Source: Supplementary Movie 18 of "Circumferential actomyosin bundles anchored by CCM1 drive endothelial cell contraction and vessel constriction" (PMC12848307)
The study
The authors image endothelial cells, which line blood vessels, in living, immobilised zebrafish embryos, mostly in the small intersegmental vessels of the trunk at 2 to 4 days post fertilisation. They ask how the actin cytoskeleton and non-muscle myosin II relate to cell shape and vessel diameter.

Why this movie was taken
It looks at a larger vessel, the dorsal aorta, to compare its cytoskeleton with that of the small vessels. No mutation or treatment is mentioned. Green is most likely the actin reporter EGFP-UCHD and magenta the myosin II light chain reporter myl9b-mCherry, both expressed in endothelial cells; overlap looks white. The colours, embryo age and fish line are not stated for this movie. In this reporter, cell-cell junctions usually appear as bright, continuous lines, and the cell cortex is dimmer. Single merged panel, 15 frames, clock from 00h00m to 00h14m, so about 1 min apart. Scale bar 20 µm. The red arrowheads were added by the authors and are not explained.

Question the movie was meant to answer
How are actin and myosin II arranged in dorsal aorta endothelial cells, and does this arrangement change over several minutes?

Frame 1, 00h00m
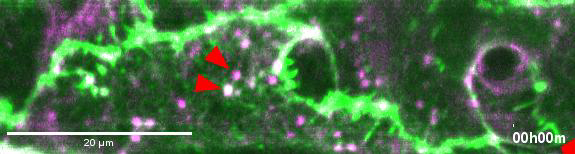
The aorta's inner wall is a single sheet of flat endothelial cells that seal to one another at junctions while blood pressure stretches them and flow shears them. Beneath each membrane, an actin cortex sets stiffness; myosin II filaments pull on actin, so where they assemble determines whether the cell carries tension along its edges, in cables across its surface, or in local patches. The movie asks which arrangement this large vessel uses and whether it holds over minutes.

At the start, actin is concentrated at cell borders, where the UCHD reporter traces thick, jagged lines with short side spikes, suggesting overlapping or protrusive junctions. The broad cell surface between them carries a dim cortical mesh and no obvious long, parallel bundles, only a few short streaks near the junctions. Myosin light chain sits in scattered spots about 1 µm across and along parts of two rounded profiles about 5–7 µm wide: it is strong at the upper and left edges of the actin-toothed first profile and forms a nearly complete rim around the second. Of the two arrowed spots, just under 2 µm apart, one is mainly myosin and the other carries actin too, so they may be small contractile clusters; mCherry held in vesicles could look similar, particularly where actin is absent. The rounded profiles may be rounded cells or vessel openings; a single frame cannot tell.

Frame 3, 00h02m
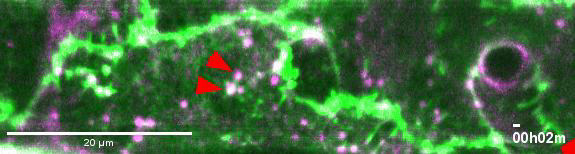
The two arrowed myosin clusters begin to converge: their separation falls from about 1.9 to 1.6 µm in two minutes, and faint actin and myosin signal rises in the gap between them. A small neighbour of the lower cluster also gains myosin. Myosin pulling on cortical actin shared by the clusters would bring them together like this, although tethered vesicles could also close up. No long surface cable assembles.

The aortic endothelium otherwise keeps its overall arrangement, while actin remodels locally at the cell edges. The side spikes on the junctions change shape from minute to minute. Beside the first rounded profile, separate actin teeth merge into a thicker band, probably through branched polymerisation in small junctional protrusions. Near the far-left junction, the beaded actin strand thins where it meets the border, and its free end becomes richer in myosin, so contractile material may be gathering there.

The myosin-rimmed profile sharpens into a cleaner ring, but its dark centre stays about 3.6–3.7 µm wide, so the cleaner ring does not show that it opened.

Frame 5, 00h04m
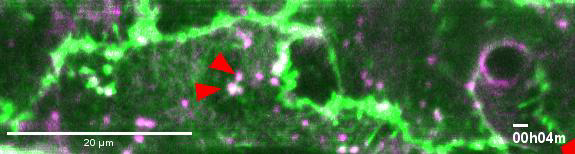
The endothelial cells keep myosin in discrete surface clusters while actin remodels at their edges. The arrowed clusters creep closer more slowly now, by about 0.1 µm to roughly 1.5 µm apart, still with no cable linking them across the cell. Nearby, a faint smear between them and the toothed junction sharpens into a compact myosin spot, and two spots under the upper junction draw out into one short streak. This suggests local assembly or merging of clusters, though vesicles moving into focus could look the same.

At the first rounded profile, actin fills the gap at its lower left and strengthens along its thin far side, so the outline becomes nearly continuous, probably by polymerisation along the cell edge. The far-left beaded strand breaks into separate beads as its attachment to the border fades, but the bead at its free end stays rich in myosin, so the gathering there holds. The upper junction, an outward arch, flattens slightly.

The myosin-rimmed ring fades on its right side without widening, so nothing indicates steady opening. A diffuse myosin patch at upper left also dims, faster than the general fading of the reporter, perhaps through cortical turnover or a focus shift.

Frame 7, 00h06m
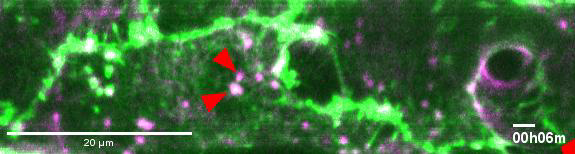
The aortic cells still hold myosin in small clusters, and one of these now appears to coalesce. The lower arrowed spot and its small neighbour close the notch between them and become one rounder, more myosin-rich body, while the upper spot stays separate at about 1.5 µm. Touching myosin filament clusters could merge this way by pulling on shared cortical actin, but fusing vesicles or a slight focus change would look similar. Six minutes without dispersal argues against brief contractile pulses here. On the cell surface to the left of the clusters, faint parallel actin streaks about 1 µm apart begin to stand out from the mesh, running across the cell from the upper junction; they are much dimmer than the junctions.

Actin at the first rounded profile goes the other way. Its lower-left edge thins steadily and then opens into a gap, so the near-continuous outline I described was transient. Local filament disassembly or edge retraction probably outpaced polymerisation there. The upper junction keeps flattening, its arch dropping by about 0.2 µm in these two minutes.

The other profile keeps a myosin-rich lower-left rim as its dark centre flattens slightly. That could be mild constriction, but the change is too small to separate from a focus shift.

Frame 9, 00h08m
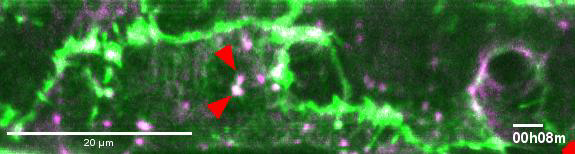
The two arrowed myosin clusters are now joining: a short neck carrying actin and myosin strengthens between them within a minute and persists, and their separation shortens again, from about 1.5 to 1.3 µm. Myosin pulling on actin shared by the two clusters would explain this, although vesicles tethered together could look alike. The lower cluster shows two lobes again, so the merger I described at six minutes was incomplete. A neighbouring spot by the toothed junction gains actin, suggesting these clusters vary in actin content.

The faint parallel actin streaks on the cell surface are now at their clearest: fine strands a few micrometres long, about 1 µm apart, running from the upper junction into the cell. They carry no matching myosin lines. They are probably thin cortical bundles, and if the vessel's long axis follows the long side of the field, they run around its circumference.

Actin and myosin along the left side of the first rounded profile condense from a slanting strip into a compact clump. The upper junction smooths as its arch drops by another 0.4 µm, perhaps reflecting a changed balance of tension between the cells on either side.

The other profile loses its myosin-rich lower rim within one minute, leaving diffuse signal, while its left edge stays strong. Such an abrupt loss could be myosin disassembly or a focus shift; it does not establish opening or constriction.

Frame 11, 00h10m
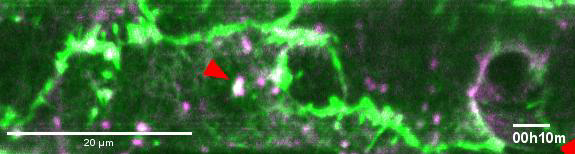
The two arrowed myosin clusters now fuse into one body that carries both proteins, the clearest reorganisation in the movie so far. Over the first minute the neck thickens and gains actin, and a short actin spike juts from the body and is gone a minute later; by 10 minutes the notch has filled, leaving an elongated body a little over 2 µm long with an actin-rich core and myosin prominent at its upper end and right edge. The authors now mark it with a single arrowhead. The assembly also shortens by about a tenth in these two minutes, continuing the approach of the earlier minutes, so the clusters are drawn together while actin fills the link. Myosin pulling on shared filaments, with local polymerisation or bundling, could do both; fusing vesicles seem less likely given so much actin, but are not excluded.

The neighbouring spot by the toothed junction loses the actin it had gained, so that association was transient. The parallel surface streaks fade back into the mesh, so those thin bundles, if that is what they were, lasted only minutes. Around the first profile, actin strengthens along the thin far side, and the upper junction flattens further. At the right shoulder of the other profile, a patch of actin and myosin builds up. No thick cable crosses the cell.

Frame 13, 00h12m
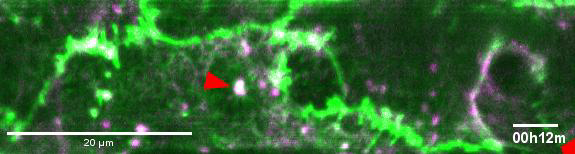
The merged cluster keeps compacting. Over two minutes its long axis shortens from a little over 2 µm to about 2 µm, and the myosin-rich upper end blends into the actin-rich core until the two reporters overlap through most of the body. Myosin drawing its bound actin inward would round it up this way, so contraction probably contributes, as in the earlier approach of the two clusters, although a fusing vesicle would round up too. The body stays in place, so any pull is local or balanced by its anchorage.

Elsewhere, the neighbouring spots keep their positions, and one isolated myosin spot farther left dims. The upper junction loses more of its arch and now dips slightly inward along its left half. Actin along the first profile's far side thins again, reversing its recent gain, while on the lower junction a short, detached actin stub beside an existing spike lengthens and meets the junction, consistent with filopodia-like protrusion. The other profile loses much of its diffuse inner myosin patch but keeps its left rim and the actin patch on its right shoulder. Faint mesh shows below the upper junction, but no long cable forms.

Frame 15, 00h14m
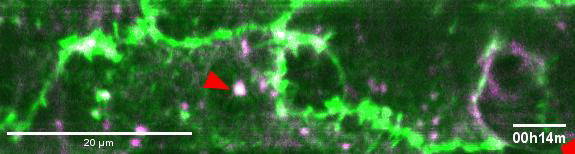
The endothelial cell rebuilds actin along the open edge of the first rounded profile. Faint wisps appear below the left-hand clump at 13 minutes, and by 14 minutes a dense actin patch about 2 µm long sits at the lower-left corner, leaving the outline nearly continuous again. The clump itself slims into a straighter strip, so new polymerisation, redistribution of existing filaments, or both could supply the patch. This edge has now filled, opened and refilled, which suggests repeated local remodelling.

The arrowed cluster persists in place and shortens by only a further 0.1–0.15 µm, so its compaction is slowing, and it gives up some of its actin overlap. The upper junction stops flattening. A thin actin strand a few micrometres long emerges from its vertex but does not cross the cell. In the other profile, a curved inner myosin line appears at 13 minutes and then blurs, so narrowing cannot be separated from a focus shift.

Over 14 minutes, this aortic endothelium keeps actin-rich junctions and myosin clusters, but two clusters converge into one, an arched junction flattens, and fine surface streaks come and go without a thick, lasting cable.

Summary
Endothelial cells line the dorsal aorta as a thin sheet, joined at actin-rich junctions and backed by a cortex that myosin II can tension. Over 14 minutes, these cells keep that layout: actin concentrates at cell borders above a dim cortical mesh, while the myosin reporter sits in scattered spots of about 1 µm and along the edges of two rounded profiles. No thick cable crosses a cell, but fine parallel actin streaks about 1 µm apart show on one cell surface, clearest at 7 to 8 minutes and largely gone by 11.

The two arrowed spots converge through most of the movie. Their separation falls from about 1.9 µm at 0 minutes to 1.5 at 4, pauses, then reaches 1.3 at 8 as an actin-containing neck strengthens; they form one body at 10. The assembly shortens from about 3.2 to 1.8 µm overall, slowing at the end. Myosin contraction of shared actin would explain this, though vesicle fusion is not excluded. The upper junction also moves: its outward arch flattens by more than 1 µm before levelling off at 12 minutes. Around the first rounded profile, edge actin fills by 4 minutes, opens by 6 and largely refills by 14. The myosin-rimmed profile changes shape, but possible focus change prevents a firm reading as constriction.

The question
The movie answers partly. If the reporters are as presumed, actin is mainly junctional, with a weak cortical mesh and, for a few minutes, thin parallel streaks; myosin is in discrete spots, plus the rim of one rounded profile and the upper and left edges of the other. The overall arrangement lasts, but individual structures change: the 0, 2, 8, 10 and 14 minute frames show two spots approaching, joining and compacting. The supplement lists this movie as converging actomyosin asters; the convergence is visible, but radiating arms are not resolved. Another movie of the study shows long actin bundles across dorsal aorta cells, so the absence of thick cables here should not be taken as typical. One field cannot establish whether the spots generate force; the myosin reporter also fades overall, so slow myosin loss is hard to judge.

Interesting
First, the arrowed spots approach from the first minutes, before their actin overlap peaks at about 9 to 12 minutes. They could be small actomyosin assemblies that pull on shared actin. Cortical asters with myosin-rich cores that persist for minutes are known from other cells, and in a simulation of such a cortex only some asters merged (PMC6171965). I am confident they converge and join, less sure that contraction is the cause. Faster volumetric imaging with a membrane or endosome marker, plus acute myosin inhibition, would separate this from vesicle fusion.

Second, actin around the first profile fills, opens and refills, while its toothed left edge becomes a straighter strip by 14 minutes and the neighbouring junction flattens. This could be a small junctional loop or gap being remodelled as tension between the cells changes. I am confident of the actin changes and the flattening, unsure of the structure and the cause. VE-cadherin labelling, with Arp2/3 inhibition and junction ablation, would test it.

Third, the other profile carries myosin around a rounded dark centre, and its rim changes from a nearly closed ring at 2 minutes to an uneven outline by 14, with an actin and myosin patch gathering on its right shoulder by 10. It could be a vessel opening under tension or a rounding cell; confidence is low. Lumen dye, a nuclear marker and laser ablation of the rim would distinguish these.

